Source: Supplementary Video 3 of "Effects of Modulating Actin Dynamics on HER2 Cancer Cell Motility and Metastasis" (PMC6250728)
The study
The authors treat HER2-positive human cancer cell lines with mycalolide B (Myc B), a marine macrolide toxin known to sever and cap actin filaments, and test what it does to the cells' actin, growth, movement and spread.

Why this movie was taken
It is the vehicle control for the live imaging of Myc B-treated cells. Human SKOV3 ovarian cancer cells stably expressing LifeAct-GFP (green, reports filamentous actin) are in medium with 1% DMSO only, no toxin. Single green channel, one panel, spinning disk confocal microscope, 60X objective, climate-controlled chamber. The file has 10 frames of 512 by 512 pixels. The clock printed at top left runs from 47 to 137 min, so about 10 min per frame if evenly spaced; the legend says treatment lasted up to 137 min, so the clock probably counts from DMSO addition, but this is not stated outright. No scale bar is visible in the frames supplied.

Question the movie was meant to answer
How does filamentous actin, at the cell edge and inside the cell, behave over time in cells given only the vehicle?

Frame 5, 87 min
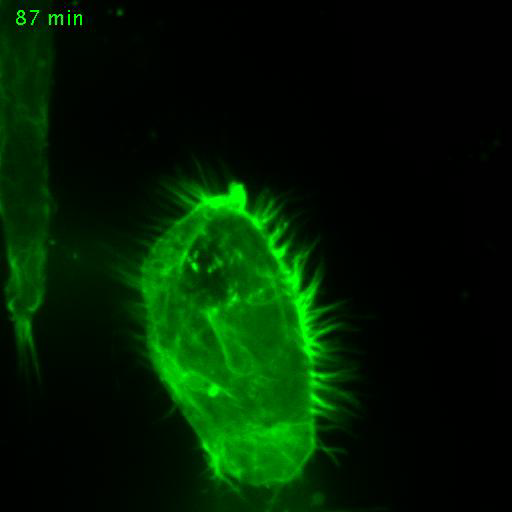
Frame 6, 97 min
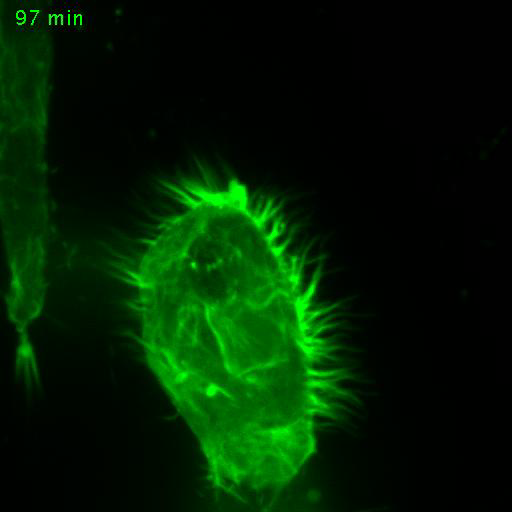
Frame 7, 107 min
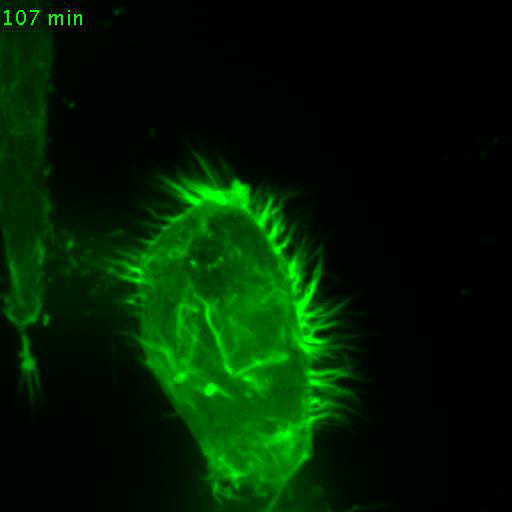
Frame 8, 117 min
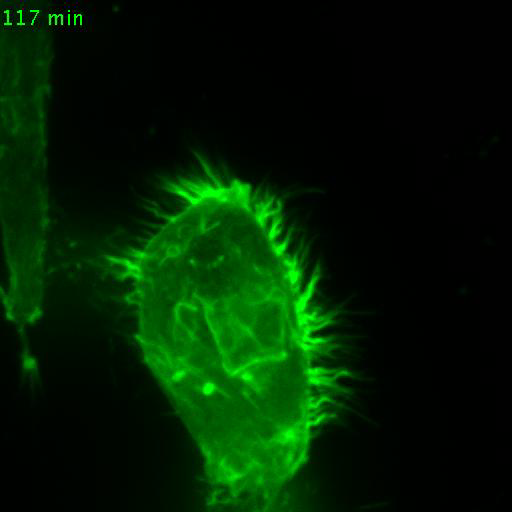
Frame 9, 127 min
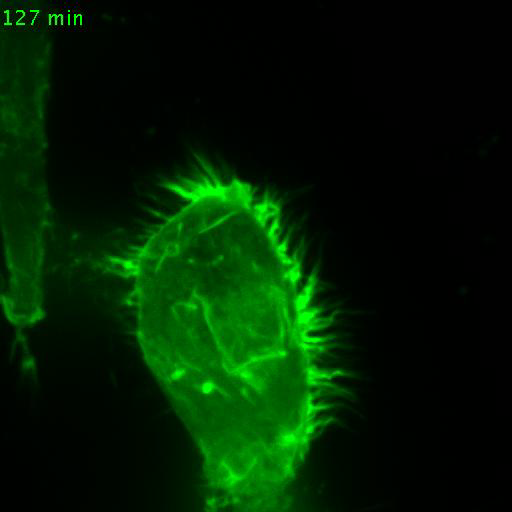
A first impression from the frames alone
A long-lived angular actin line that becomes a nearly closed polygonal frame while neighbouring filaments turn over. Seen: a hairpin line at 87 min becomes a two-armed line with a sharp corner. The corner stays in place from 97 to 127 min while both arms brighten, and it broadens at 137 min. A strand beside the right flank joins the lower arm by 117 min, almost enclosing a panel. The wavy line, diagonal filament and narrow loop nearby come and go. Known: circular dorsal ruffles usually travel and close within tens of minutes, and stress fibres usually end at adhesions and do not make an unattached sharp corner. Inference: this may be a pinned membrane fold, the edge of an overlapping flap, or a crosslinked bundle bent around an organelle such as the nucleus. The background mentions no such structure, and a stable scaffold inside a fast-turnover network would be informative.

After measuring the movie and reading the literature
A bent actin cable that lasts under an hour
In the only untreated cell filmed this way, an L-shaped actin strand appeared piece by piece and kept its corner for 40 minutes, but one arm shifted by about a micrometre, most other strands lasted as well, and similar long-lived thin actin bundles are already described.

The untested parts come first. The movie has one colour and one focal plane, so the height of this structure, its attachments, its relation to the nucleus and its subunit turnover cannot be tested. Only one vehicle-treated cell was filmed this way.

In that cell (1 of 1), an L-shaped actin line is really there. After drift correction, the vertical arm emerges at 87 min and the lower arm at 97 min. Of 60 random paths traced in the same frames, none matches the vertical arm at 87-127 min, two do at 137, and at most one matches the lower arm. The fitted corner stays within about 4 pixels, roughly 0.6 micrometres, at 94 to 100 degrees from 97 to 137 min. A right-hand strand becomes clear at 117 min.

Four measurements cut against the first description. The lower arm shifts by about 0.9 micrometres beyond drift. Six of nine other interior ridges last from 97 to 137 min too, so this is not a lone stable object in a fast network. The vertical arm halves after 107 min rather than brightening on. And the figure never nearly closes: its top side fades before its right side is complete.

Assembly or focus? Both cells change together around 77-97 min, and one debris spot blurs, which points to a changing layer or a shared shape change. Against a simple focus jump, another debris spot stays sharp and the sides appear at three separate times beside an already bright blob. I infer assembly plus some focus change, but a focus-only explanation keeps about a quarter of the probability.

The most likely identity, by inference, is ordinary cortical actin bundles joined at a node. The nearest paper opened, PMC7877910, describes cortical stress fibres that form de novo mostly under the nucleus, associate with one another and live from minutes to more than 1.5 hours. A 40-50 min lifetime is therefore unremarkable. A dorsal fold remains possible, because ruffles can stall and last tens of minutes.

The paper prints the line in the Fig. 3B DMSO '2h' panel but, in the passages read, does not discuss it. The two other LifeAct movies show no such frame, 0 of 2, but both are drug-treated. What is left as new is only an angular layout in one cell. I class it as a new case of a known kind, low interest. A z-stack with membrane, nuclear and paxillin markers would decide.

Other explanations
1. Structure that existed already and mainly came into focus (0.25).
FOR: both cells change together. The neighbour's tip texture falls 5.1 to 0.9 (47-77 min), then 5.1 and 8.5 (87-97). The outline shrinks 42k to 33k px and recovers to 40k. A second debris spot dims and broadens at 67 min (amplitude 21 to 11, sigma 3.1 to 4.2).
AGAINST: one debris spot is steady (sigma 2.8-3.3); the sides appear at three times. Debris height is unknown and its sensitivity to defocus was not proved, so focus is not excluded.

2. Dorsal fold, ridge or flap edge (0.12).
FOR: curved arms, broadened corner at 137 min, lower arm that moves about 0.9 um.
AGAINST: no travelling ring or closure. Published dorsal ruffles can last several tens of minutes and stall, so lifetime does not decide.

3. Bundle bent round the nucleus (0.07).
FOR: a smooth dim patch about 40-50 px wide is seen at the site from 57 min.
AGAINST: no stain; the probe-poor area at the top is another candidate; the patch later brightens (98 to 124) and gains filaments.

4. Substrate scratch (0.01): absent for 40 min, and one arm moves.

5. LifeAct-stabilised bundles: a modifier, not exclusive. Dose-dependent effects on stress fibre dynamics are reported; expression here is unknown.

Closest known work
PMC7877910 (opened, passages) is nearest: cortical stress fibres in U2OS cells and MEFs. Same: thin bundles of varied orientation formed de novo, mostly under the nucleus, associating with one another, half-life about 25 min and up to more than 1.5 h. Differs: known ventral plane and adhesion-attached ends; SKOV3 not mentioned in the passages read. Left as new: only the angular three-sided layout in one SKOV3 cell.
PMC4289068 (opened): circular dorsal ruffles, several tens of minutes, may stall; differs in being propagating waves about 5 um wide.
PMC5316839 (opened): LifeAct vortices, stars and asters in HeLa; differs in radial layout.
PMC6397297 (opened): LifeAct dose-dependent artefacts.
PMC5341625, PMC7693753 (not opened): crosslinked actin networks and slow-disassembling fibres in trabecular meshwork cells; leads only.

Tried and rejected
Duplicate frames: none. Saturation: 202-493 px per frame, interior mean about 105-121. Bleaching: mean 121 to 106. Drift: removed. Template matching: whole L 0.80-0.89 in frames 7, 9, 10, 0.69 in frame 6, 0.50 in frame 5, at most 0.27 earlier; it shows absence from the imaged layer, not from the cell. Random-path null: supports the line. Persistence test: rejects unique stability, 6 of 9 other ridges also last. Rim/interior and global ridge measures did not separate focus from remodelling. Fixed-row profiles of the vertical arm jump between ridges in early frames, so only the lower arm's 97-137 min rows are used from a check. DMSO and actin search: no close case.

